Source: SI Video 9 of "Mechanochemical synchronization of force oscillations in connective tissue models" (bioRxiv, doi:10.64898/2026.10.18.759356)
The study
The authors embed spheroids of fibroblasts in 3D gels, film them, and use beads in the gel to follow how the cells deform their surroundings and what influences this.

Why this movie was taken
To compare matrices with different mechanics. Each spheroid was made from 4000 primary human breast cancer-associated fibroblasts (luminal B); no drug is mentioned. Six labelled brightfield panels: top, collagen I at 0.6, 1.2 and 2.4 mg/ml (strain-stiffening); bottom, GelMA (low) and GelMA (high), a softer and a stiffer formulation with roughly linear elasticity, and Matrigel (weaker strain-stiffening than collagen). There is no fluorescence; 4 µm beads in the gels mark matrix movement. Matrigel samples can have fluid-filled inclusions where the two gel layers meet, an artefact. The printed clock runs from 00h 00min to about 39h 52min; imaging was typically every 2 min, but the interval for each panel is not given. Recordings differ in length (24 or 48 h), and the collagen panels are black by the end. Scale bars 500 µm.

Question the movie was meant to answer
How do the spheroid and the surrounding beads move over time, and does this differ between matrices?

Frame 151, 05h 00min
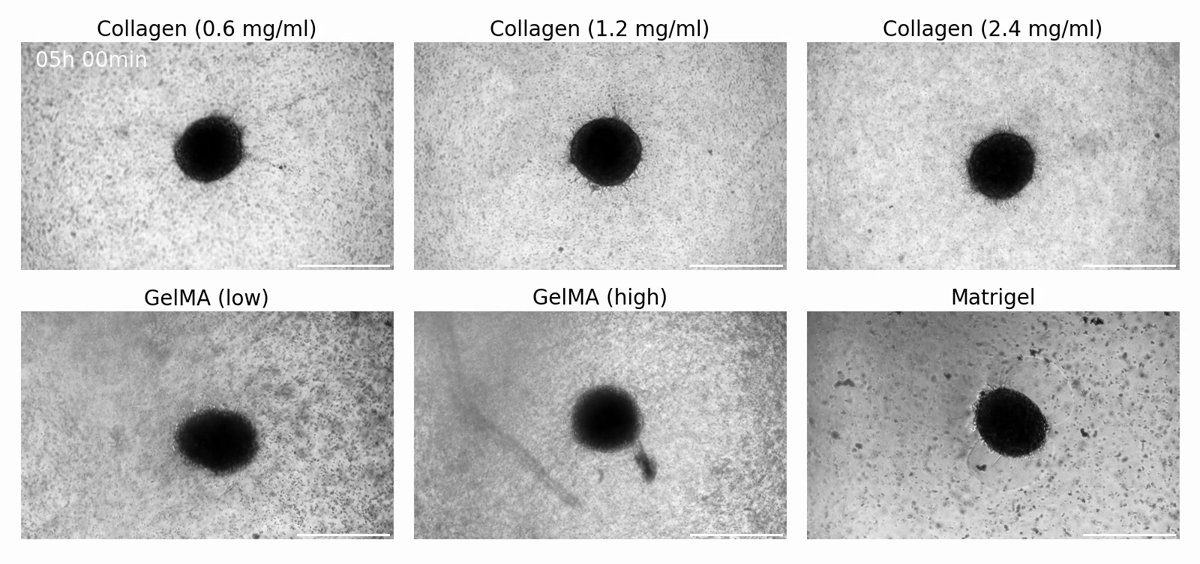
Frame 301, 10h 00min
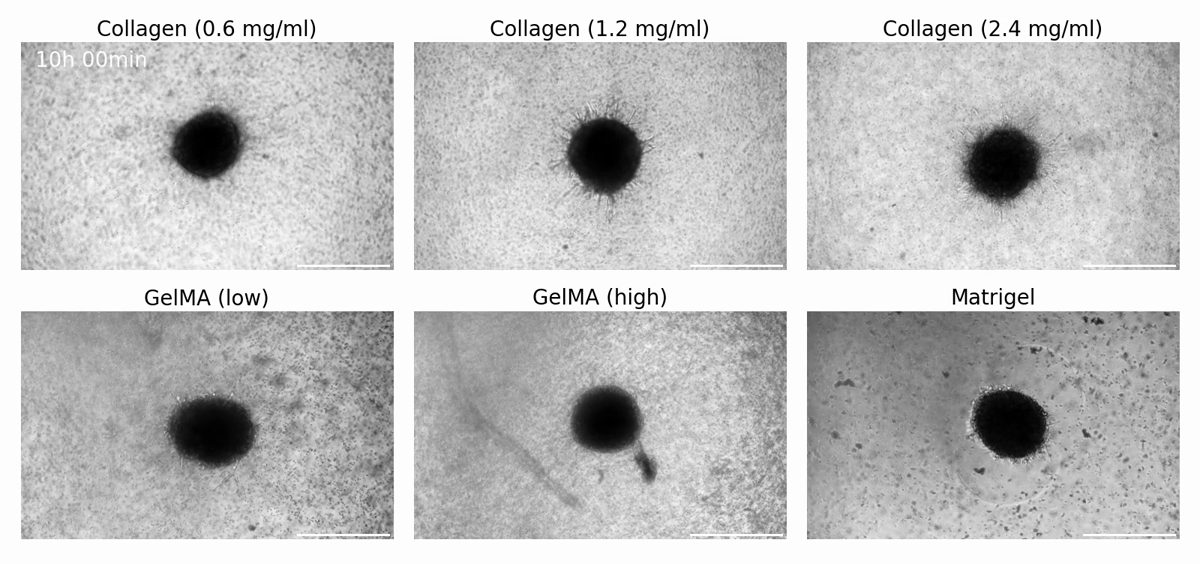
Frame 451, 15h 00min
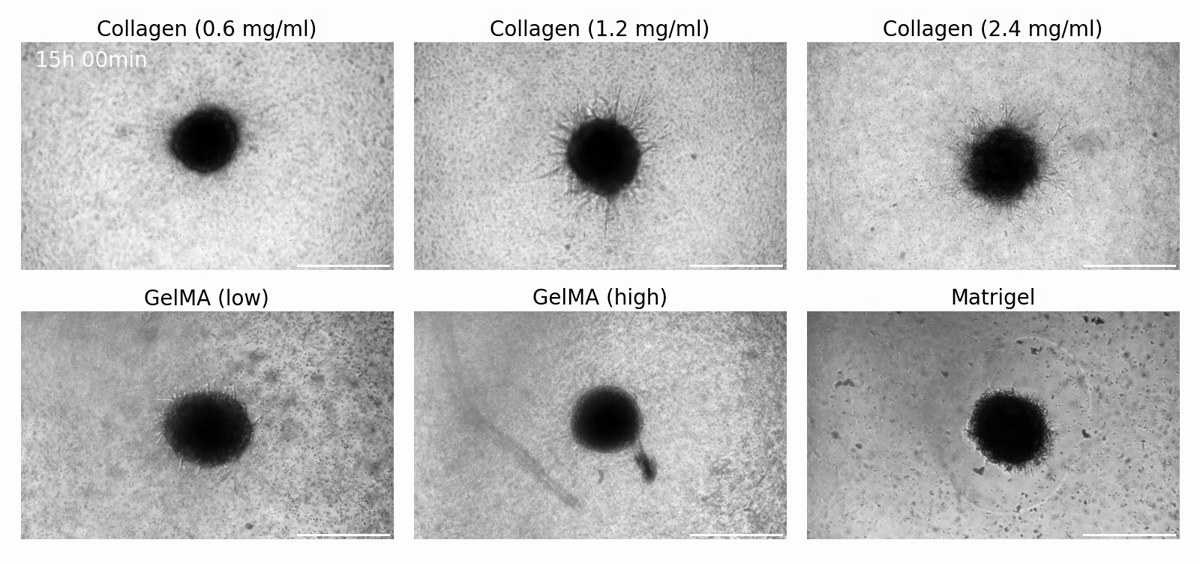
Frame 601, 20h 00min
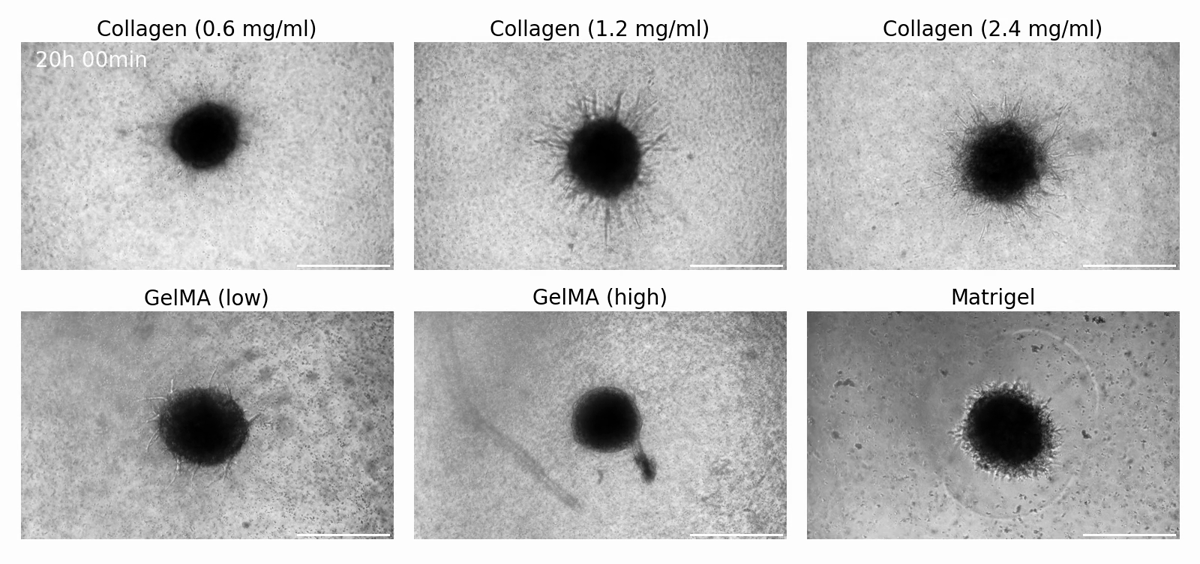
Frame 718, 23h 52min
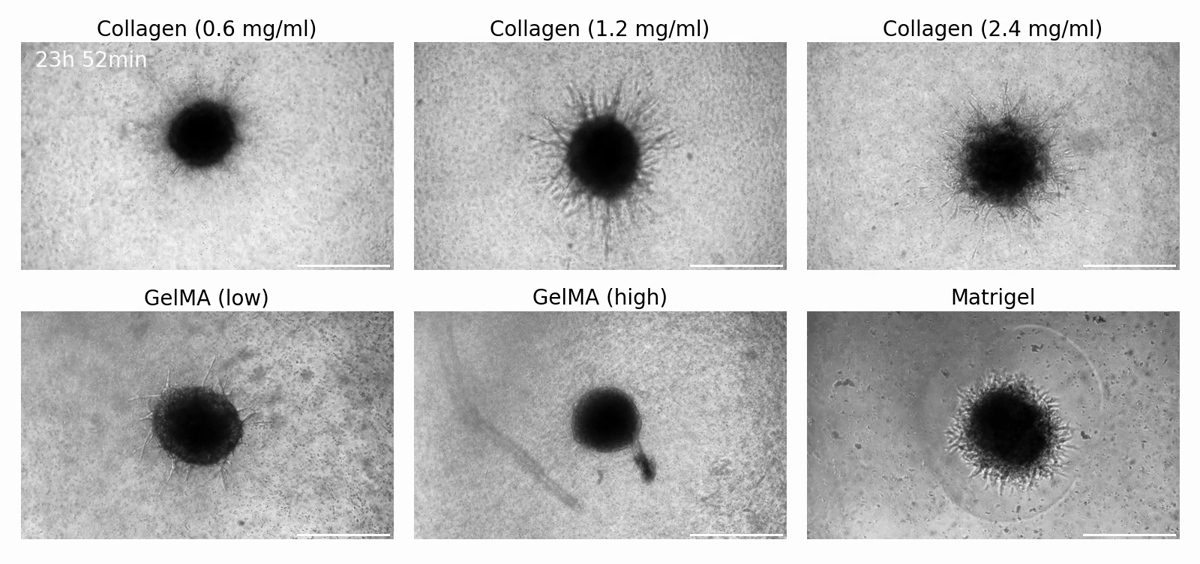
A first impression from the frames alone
Spheroid-wide sawtooth contraction: fast outward recoil and slower reloading about every 17–25 min, in collagen only. Seen: beads on all sides spring outward within about 4–8 min, are reeled in quickly at first and then more slowly, and repeat this until the recordings end at 24 h. No such rhythm is visible in GelMA or Matrigel. Known: similar twitches were reported for luminal B spheroids in collagen (PMC7192581), with unknown origin. Inference: the asymmetric waveform resembles a relaxation oscillator (load, threshold, shared release) more than a smooth clock. Coordinating cells around the whole rim needs a shared signal, such as calcium or gap junctions, or tension shared through the gel. The clock advances in steps of about 4 min, so the recoil spans only one or two samples and its true speed is unknown.

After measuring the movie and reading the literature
Fibroblast balls tug collagen in synchronised pulses
In all three collagen panels, balls of cancer-associated fibroblasts let the gel go on every side within minutes and pull it back, on average every 22–24 minutes, with no comparable rhythm in GelMA or Matrigel over the same 24 hours; this is real, but it is the source paper's main result and was first published in 2020.

First, the limits. This movie has no cell-free or dead control, no calcium or force reporter, and one frame per 4 min. It shows a motion; it cannot test its cause.

The motion is real. Fibroblast spheroids in collagen pull the gel inward for a day and pulse on top of that pull. In 3 of 3 collagen panels the gel jumps outward within one or two samples and is drawn back, fastest in the first 8–12 min. Under one fixed rule I accept 143 releases after 6 h; 142 are outward in all eight sectors. Mean intervals are 22–24 min, with a spread of 12–36 min, so this is a rhythm but not a clock. Over the same hours GelMA (low), GelMA (high) and Matrigel give 0, 1 and 2 events, the single one being frame jitter. An injected 0.3-pixel step is detected in those gels, and the motion is neither drift nor magnification.

Other movies: 4 of 4 pulse in collagen, but only 2 of 4 with a 20–25 min rhythm. A second collagen CAF spheroid pulsed about every 52 min and healthy fibroblasts sparsely; alginate gave none. MEK/ERK inhibition weakened pulses about 13-fold without abolishing them. The variation fits the paper's passage effect.

Evidence against a strict 'collagen only': GelMA (low) after 24 h carries twice as much radial as tangential power, with a weak 24 min peak, and Matrigel is above its control too. Neither shows a clear rhythm.

The interpretation is partly right. A shared signal is supported by the authors' calcium waves and drugs. Simultaneous release is unproven: they report a fast wave, though at this spheroid size from only two pulses. The load-threshold idea is untested. Release size predicts the next interval in 0 of 6 traces, yet the preceding interval nominally predicts release size in 3 of 6. That mixed result fits either a relaxation or an excitable oscillator.

Nothing central is new. The preprint describes and plots these pulses, cites this movie for the matrix comparison, and gives intervals for the three collagens. The same laboratory published synchronised 20-min twitches in 2020 (PMC7192581). Peroxide removes the pulses in 4 of 4 treated spheroids. Whether collagen is needed for stiffening, ligands or load is open and cannot be settled here.

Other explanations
1. Focus, magnification, stage or temperature artefact: under 1%. The collagen panels are uncorrelated with one another (r 0.02), tangential motion is flat, displacement does not grow in proportion to radius, and peroxide stops pulsing.
2. Relaxation oscillator with a fixed threshold (first reader): about 0.35, untested. Release size predicts the next interval in 0 of 6 traces (all p over 0.35). But a longer wait precedes a larger release, nominally, in 3 of 6: collagen 1.2 r 0.45, p 0.002; SI Video 12 control r 0.30, p 0.034; ERK-inhibited r 0.41, p 0.050; not in 0.6, 2.4 or SI Video 1. That partial support is not corrected for six tests and also fits an excitable system with recovery.
3. Excitable trigger: about 0.5. The paper's brief force rise before each drop favours it; my statistics do not decide.
4. Gel rupture: under 3%. The gel is pulled back each time and the authors see no rupture. ED Fig 7 does show collagen softening on cyclic strain, alike at all three concentrations.
5. Strictly simultaneous release rather than a sub-minute wave: not separable here.
6. Faint rhythm in GelMA (low) after 24 h or in Matrigel: about 0.2. The paper says 'reduced', not absent.

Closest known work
PMC13738475 (the source preprint; opened by DOI): same experiment and result.
Nearest independent publication: PMC7192581 (eLife 2020; opened), same laboratory. Luminal B spheroids in 1.2 mg/ml collagen show 'collective twitching', radially symmetric, about 20 min, 15 min contraction and 5 min relaxation, origin unknown. Same: rhythm, waveform, symmetry. Differs: in the passages read, twitches are not compared across collagen concentrations, GelMA and Matrigel; the preprint supplies that.
PMC3653915 (opened): calcium oscillations of single myofibroblasts, 65–84 s, faster on stiffer substrates; far shorter period.
Left as new after both: only the interval/size statistics, which are inconclusive.

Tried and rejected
Magnification, focus or stage artefact: rejected. Gel-wide drift: fitted and removed. Resolving a wave: not possible at 4 min. Load-threshold test: inconclusive, with results both ways. Rhythm in GelMA or Matrigel: none clear; the left-right correlation of 0.84 in GelMA (high) comes with lag-1 autocorrelation of -0.47, i.e. position jitter. Peak counts in a check scaled with each trace and gave 13 spurious 'pulses' in alginate; replaced by a fixed rule that gives 0. Alternating ripple in the first 2–4 h of SI Videos 1, 2 and 12 was not pursued; all counts start at 6 h. Correction to my first draft: the alginate movie is 10.5 h long, not 24 h, and I had counted about 6 pulses by eye in its collagen panel; 4 fall after 6 h.

